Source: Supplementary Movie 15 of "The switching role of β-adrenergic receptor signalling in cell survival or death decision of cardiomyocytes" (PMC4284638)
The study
The authors combine a mathematical model with experiments on cultured heart muscle cells (ventricular cardiomyocytes) from adult male Sprague–Dawley rats, to ask how β-adrenergic receptor signalling affects whether the cells live or die. Isoproterenol (ISO) activates both β1 and β2 receptors; metoprolol selectively blocks β1.

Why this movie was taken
It is part of the live-cell survival tests of receptor blockers. Two conditions are merged side by side: left, 1 µM ISO alone (label "ISO 1 uM"); right, cells preincubated with metoprolol (10 µM according to the main text), then given 1 µM ISO (label "Meto + ISO 1 uM"). The images are greyscale, with no fluorescent marker mentioned. In this assay, rod-shaped cells with intact sarcomeric structure are counted as surviving. Both panels have a printed clock, 0:00 to 12:00; 13 frames, one per hour for 12 hours, on an automated microscope. No scale is given for this movie.

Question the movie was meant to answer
How do the shape and survival of the cells compare over 12 hours between ISO alone and metoprolol plus ISO?

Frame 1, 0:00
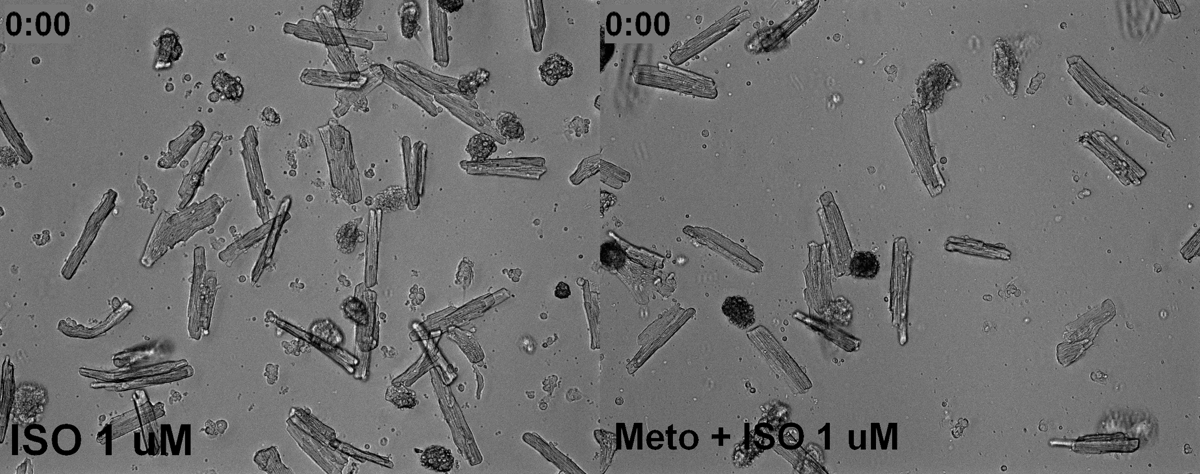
These adult rat ventricular myocytes keep their rod shape because bundles of sarcomeres run along each cell, and that shape lasts only while the membrane is intact, ATP is available and resting Ca2+ is kept low. From other work, low ATP locks the cross-bridges in rigor, which shortens the cell but usually leaves it elongated or block-like, whereas Ca2+ overload with some ATP left drives severe hypercontracture (PMC12325465). Loss of the rod therefore serves as a readout of failing survival.

Isoproterenol drives both β receptors. From other work, β1 acts through Gs, cAMP and PKA to raise Ca2+ cycling, and promotes death through PKA and CaMKII (PMC4383083). β2 also couples to Gi, which can support survival through PI3K and Akt (PMC8576015). Metoprolol prefers β1, so the comparison asks whether β1 carries the toxic signal. The preference is modest, only about twofold in cells carrying the human receptors (PMC2994877), so at 10 µM it probably blocks much of β2 as well.

At 0:00 most myocytes in both conditions are still elongated rods with blunt or stepped ends, where they were once joined to neighbours, and with lengthwise internal texture; sarcomere striations are not clearly resolved here. Dark or granular rounded cells already lie among them, probably casualties of enzymatic isolation rather than of the drug. The ISO-alone field starts more crowded, so survival must be judged as the fraction of initial rods that persist.

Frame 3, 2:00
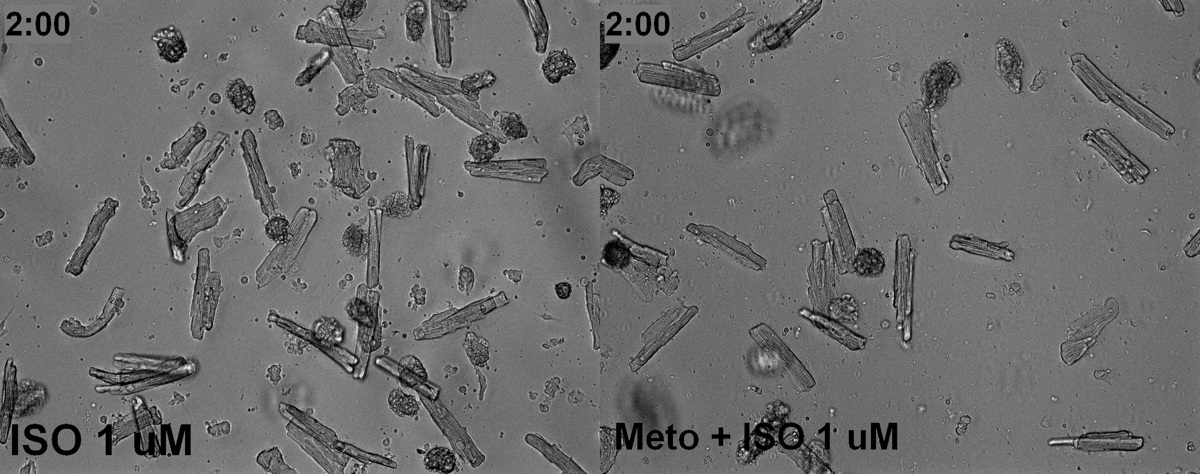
Under ISO alone, some myocytes are already losing the balance between Ca2+ load and energy supply that keeps a rod relaxed. In the first hour, near the middle of the field, a granular ball appears where two rods had crossed, leaving one rod beside it, and in another overlapping group a rod is replaced by compact, blebbed bodies. In the overlapping group at the top of the field, one rod is replaced by a narrower refractile body by 1:00, and a pale rod crumples by 2:00. Movement of overlapping cells blurs exactly which rod collapsed. A broad myocyte shortens stepwise through both hours, to roughly three-quarters of its length, and its ends turn ragged. A slender isolated rod holds through 1:00, then loses about a sixth of its length by 2:00 as its ends roughen, and another broad cell folds up at one end. These changes suggest sustained contracture rather than a beat caught in one frame.

Such early collapse fits Ca2+ overload or ATP depletion better than slow, transcription-dependent death, though isolation-damaged cells may simply be failing first.

With metoprolol, the attached rods keep their length and blunt ends. One rounded cell disappears from its place, probably by detaching, which is not a new death. The contrast fits β1 driving the early injury, but few cells have changed.

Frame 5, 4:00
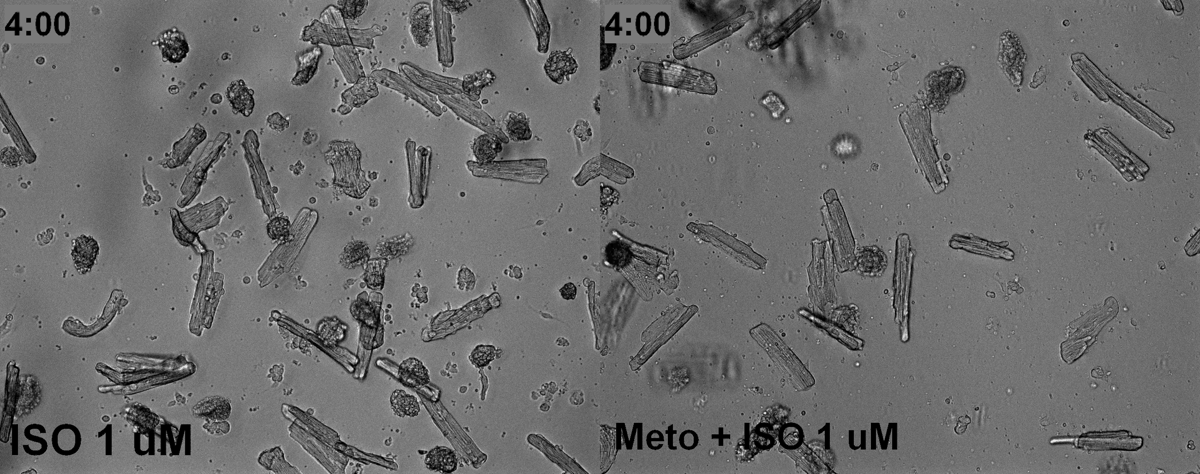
Under ISO alone, individual myocytes keep crossing into contracture at different times while neighbours stay relaxed. By 3:00 a slender rod beside a granular ball, still full length at 2:00, has shortened to less than half its length and widened into a squat block. The isolated slender rod, already shortened and rough-ended, loses only a little more length by 3:00 but is a granular ball by 4:00, so its collapse has a slow phase and then a fast one. Two crossed rods at the lower left contract into one dark, compact body by 3:00. An obliquely lying rod also shortens by about a seventh and roughens by 3:00, and a small, dark, narrow cell crumples by 4:00.

This pattern suggests a threshold in each cell: it probably copes with rising Ca2+ load and ATP demand until pumping fails, then its myofibrils lock short. The squat block may be rigor from low ATP, and full rounding Ca2+-driven hypercontracture, but shape alone cannot prove this. The broad ragged myocyte has almost stopped shortening without recovering, supporting lasting contracture.

With metoprolol, the in-focus attached rods keep their length; the blurred bodies are drifting cells, not new deaths. The difference increasingly fits β1-driven injury.

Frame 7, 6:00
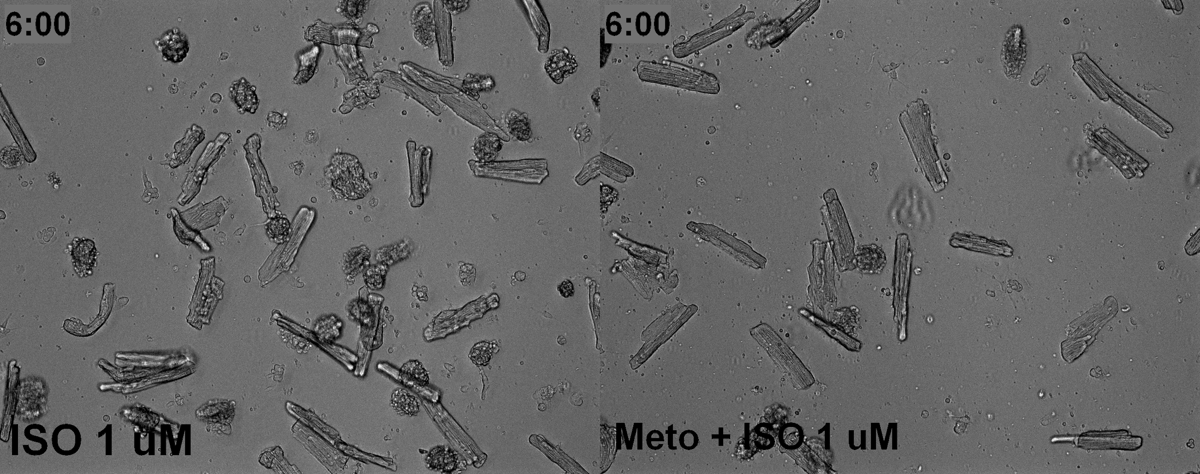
Under ISO alone, injured myocytes move on from contracture to full collapse while more rods begin to fail. The broad ragged cell rounds between 4:00 and 6:00 into a blebbed, granular body, so its earlier halt was a pause, not an endpoint. The squat block also becomes a granular ball by 6:00. This two-step course suggests partial, perhaps rigor-like shortening, then loss of membrane Ca2+ control, with hypercontraction tearing the membrane from the myofibrils as blebs; without a Ca2+ or ATP probe that remains a guess.

In the overlapping group at the top of the field, an upright rod that was still full length at 5:00 has lost about a third of it by 6:00, and bright bands cross it, suggesting that stretches of its myofibrils have shortened unevenly. The rod that touched the folded cell draws its end back by 5:00, leaving a gap. A slender rod ending at a granular ball stays elongated but narrows and roughens by 6:00, probably an early stage of injury. Many other rods still hold their shape.

With metoprolol, the attached rods keep their length and outline. Rounded cells leave two groups by 5:00, which is detachment of cells already collapsed. This still fits β1-driven injury.

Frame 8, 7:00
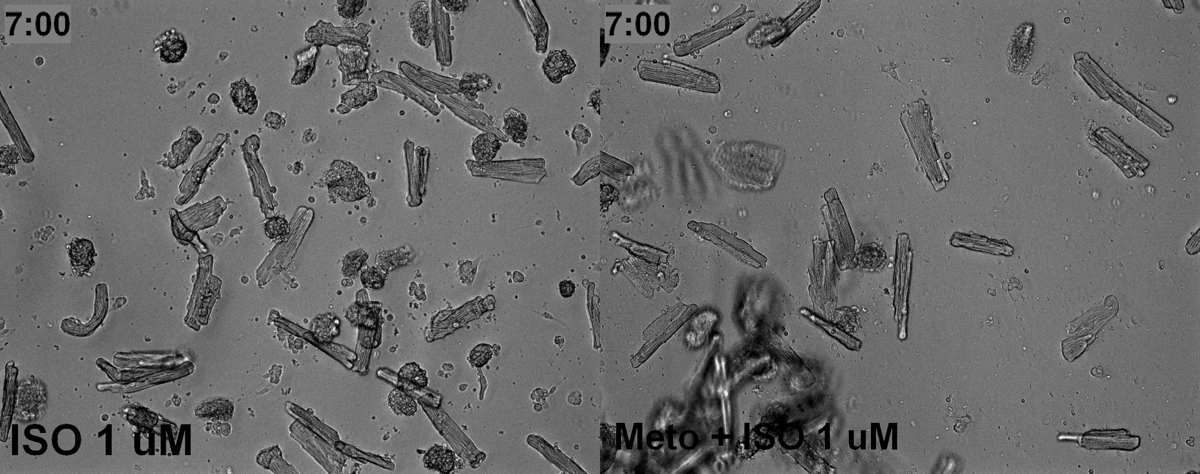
Under ISO alone, contracture deepens in cells that were already injured, most clearly in the overlapping group near the top of the field. There the upright, banded rod has become a squat block about half its earlier length, and the rod that crossed it has also drawn in and turned lumpy. That cell was a full-length rod two hours ago, so it passed from rod to block in at most two hours. An isolated, rough-edged oblique myocyte draws in its ends slightly, and the curved slender cell shortens and thickens a little. The slender rod attached to a granular ball shortens only slightly, so its injury is advancing slowly. This graded shortening probably means that some myofibrils lock before others, as ATP falls or Ca2+ control weakens in part of the cell. Other rods still hold their shape, so cells differ in how long they tolerate the drive.

With metoprolol, the attached rods show no clear shortening. A clump of loose cells drifts over them out of focus, but part of the outline of the rod beneath, including its lower end, shows in its usual place, so this is probably not new death. The difference remains consistent with β1-driven injury.

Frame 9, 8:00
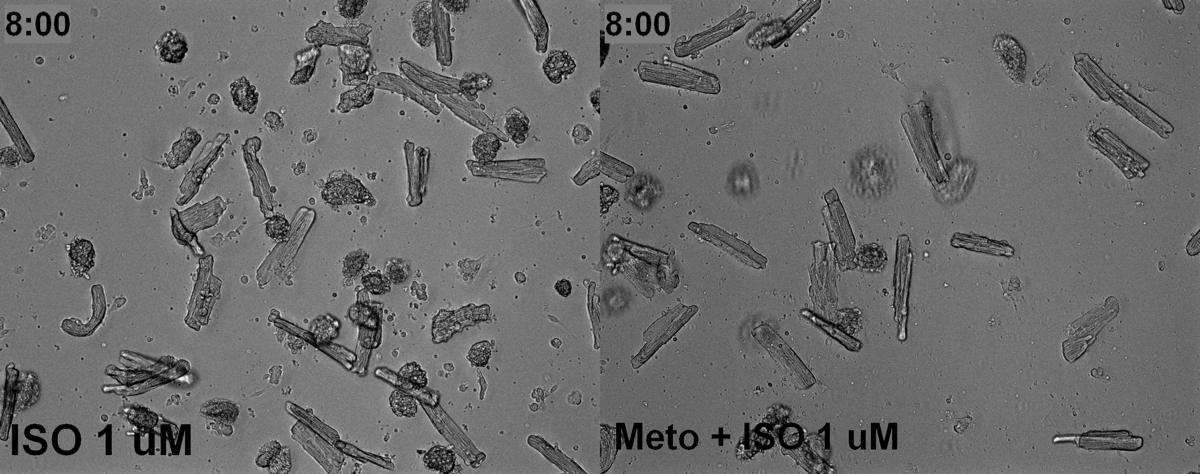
Under ISO alone, contracture is turning into full collapse in more cells. The rough-edged oblique myocyte that had been drawing in its ends crumples into a bent, lumpy body, losing nearly a fifth of its length in the hour. A blunt-ended cell at the lower edge of the field becomes a compact, granular mass. These repeat the two-step course: shortened cells probably lose membrane Ca2+ control, and hypercontracting myofibrils then pull the membrane into blebs. In the central cluster, a loosely held granular body looks rounder beside the ball that was once the squat block; it had already collapsed and has probably just turned, so it is not a new death. The squat block at the top of the field stays a block, another pause between shortening and rounding. The slender rod joined to a granular ball keeps most of its length, and many other rods hold, so tolerance still varies between cells. The overlapping rods at the lower left shift and draw in slightly without clear collapse.

With metoprolol, the loose clump has largely drifted off, and the rod beneath is full length, with straight sides and lengthwise myofibrillar texture. This confirms that the clump hid a surviving cell. Its attached neighbours also keep their shape, consistent with β1 block limiting injury.

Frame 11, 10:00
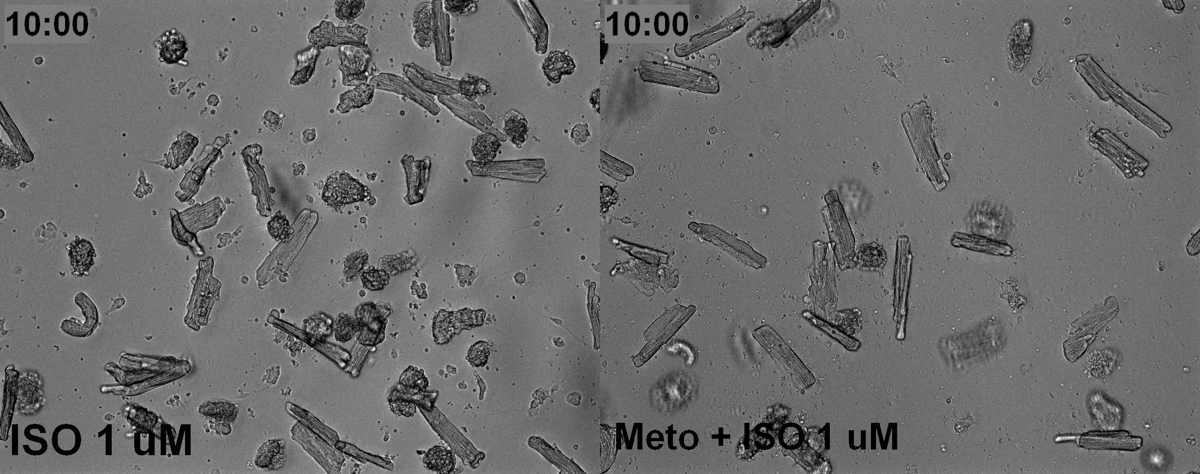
Under ISO alone, rods that had tolerated the drive for 8–9 hours are now failing, some within a single hour. Between 9:00 and 10:00 a rod lying across two granular balls crumples into their blebbed mass, while the long rod beneath it persists. In the central lower cluster an upright cell also rounds up, though overlap hides its outline. Other cells fail gradually: the upright cell near the middle shortens by about a sixth, mostly by 9:00, and its ends flare, and the slender rod draws away from its granular ball. Progressive contracture in some cells and abrupt collapse in others fit gradual energy or Ca2+ failure followed by a faster loss of control, though neither was measured. A small dark rounded cell leaves by 9:00, and a rod at the edge of the field is gone by 10:00 without having been seen to collapse, so it is lost from view rather than a recorded death.

With metoprolol, nearly all attached rods keep their length and lengthwise texture as blurred loose cells drift past. One exception appears at the lower edge: by 10:00 a rod partly covered by a granular cell has drawn in one end and formed a rounded bleb there. The blocker therefore does not abolish failure, but the general stability under the same ISO dose still fits β1-driven injury.

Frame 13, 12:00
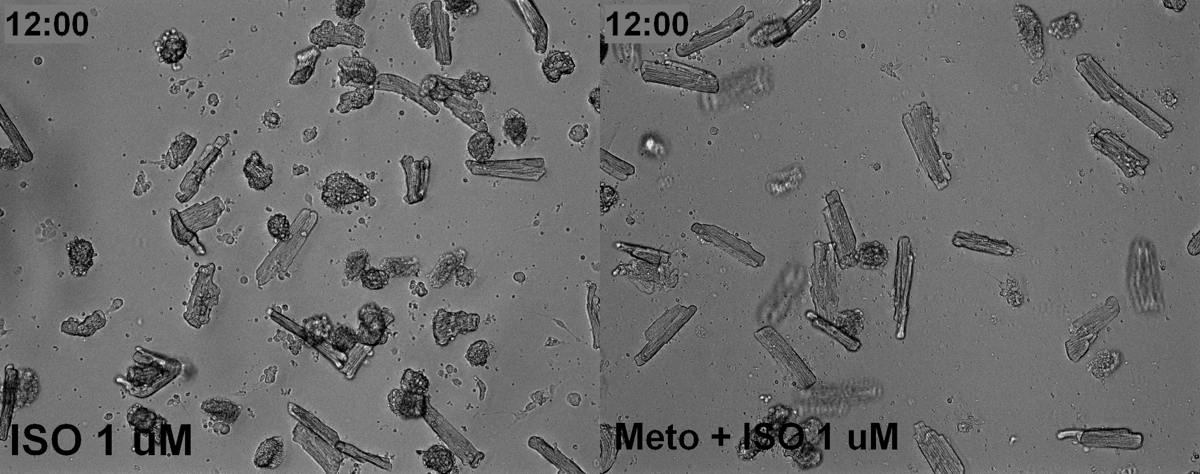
Under ISO alone, failure continues to the last hour, so the rods that held for 10 hours were not permanently resistant. By 11:00, in the overlapping upper group, one rod collapses into a compact body beside its granular ball, while the rod beneath shortens and blebs. By 12:00 the slender rod, slowly injured since about 6:00, becomes a granular ball, the curved cell crumples, and the fanned rods at the lower left contract into a ragged mass. The squat block at the top of the field, paused since 7:00, also contracts into a compact body by 12:00. Long tolerance or a long pause followed by collapse within an hour again suggests that Ca2+ or energy control fails at a threshold. The granular cell appearing at 11:00 probably drifted in. Some rods still survive.

With metoprolol, a loose clump lies over the edge of the field at 11:00, and by 12:00 the rods it touched are still full length. Two attached cells are exceptions. The rod at the lower edge shrinks to a block by 11:00 and a granular mass by 12:00, and a rod touching a rounded cell turns granular at the touching end and shortens slightly. Nearly all the others last the 12 hours almost unchanged, fitting β1 as the main driver of injury. Active β2 protection is untested here without selective β2 block, and one field per condition cannot give a survival rate.

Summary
The myocyte stays a relaxed rod only while it can pump Ca2+ and supply ATP; when either fails, its myofibrils lock short, and many cells go on to become granular, blebbed balls. Isoproterenol loads this system through β1, known elsewhere to raise Ca2+ cycling via cAMP and PKA, while β2 may support survival through Gi. Under ISO alone, some rods collapsed within the first two hours, and others kept failing at different times. A broad myocyte shortened by 2:00, sat as a ragged block at 4:00 and rounded by 6:00. A slender isolated rod shortened by 2:00 and was a ball by 4:00. The oblique cell shortened in steps from 3:00 and crumpled by 8:00, and an upright rod at the top became a block by 7:00 and a compact body only at 12:00. Slender and fanned rods that had shortened slowly collapsed by 12:00, though some rods survived. With metoprolol, nearly all attached rods kept their length and lengthwise texture; those reached by drifting clumps at 7:00 and 11:00 reappeared intact. One rod at the lower edge contracted from about 10:00 and was a granular mass by 12:00, and another turned granular at one end. The pattern suggests cell-specific thresholds of Ca2+ or energy failure, which the blocker keeps most cells from reaching.

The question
The movie answers it partly: the direction is clear, the size and mechanism are not. Counted by eye, somewhat more than half of about 45 ISO rods shorten, round or bleb, whereas only one or two of about two dozen attached myocytes given metoprolol first do so under the same ISO dose. Comparing 0:00 with 12:00 shows the outcome; 2:00, 4:00, 6:00, 8:00 and 10:00 show the losses accumulating. The same direction appears in the study's companion movie at 100 nM ISO. This fits β1 carrying most of the injury, but metoprolol's modest β1 preference (about twofold at human receptors, PMC2994877) means that 10 µM probably blocks much of β2 too. There is one field per condition, the ISO field starts more crowded, loose cells drift through, and striations are not clearly resolved. This movie has no vehicle control, and in the study's separate control movie (Supplementary Movie 2) some untreated rods also shorten and round over about 11 hours, so part of the ISO loss is probably baseline. Without metoprolol-only or selective β2-block controls, the movie cannot give a survival rate or show that β2 protects.

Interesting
First, some cells pause for about 3–5 hours as short blocks before collapsing further, while others go from rod to crumpled body within an hour. The pause could be rigor from low ATP, and rounding Ca2+-driven hypercontracture. I am confident of the two courses, but unsure of the cause. Ca2+ and ATP reporters, with a myosin inhibitor such as blebbistatin, could separate them.

Second, similar neighbouring myocytes fail from about 1 to 12 hours, and some never do; a few fail late even with metoprolol. Receptor number, mitochondrial reserve or isolation damage could set tolerance. The spread is clear; its basis is a guess. Measuring cAMP, Ca2+ and mitochondrial potential in each cell before failure would test it, with a matched vehicle control for isolation damage.

Third, several early ISO failures are in crossed or touching cells, and both metoprolol exceptions touch or overlap a rounded cell, so contact or leakage from dying neighbours might spread injury. Confidence is low: some rods touching balls last 12 hours, and isolated rods also fail. Sparse plating, or injuring one cell by laser beside a healthy rod, would test this.

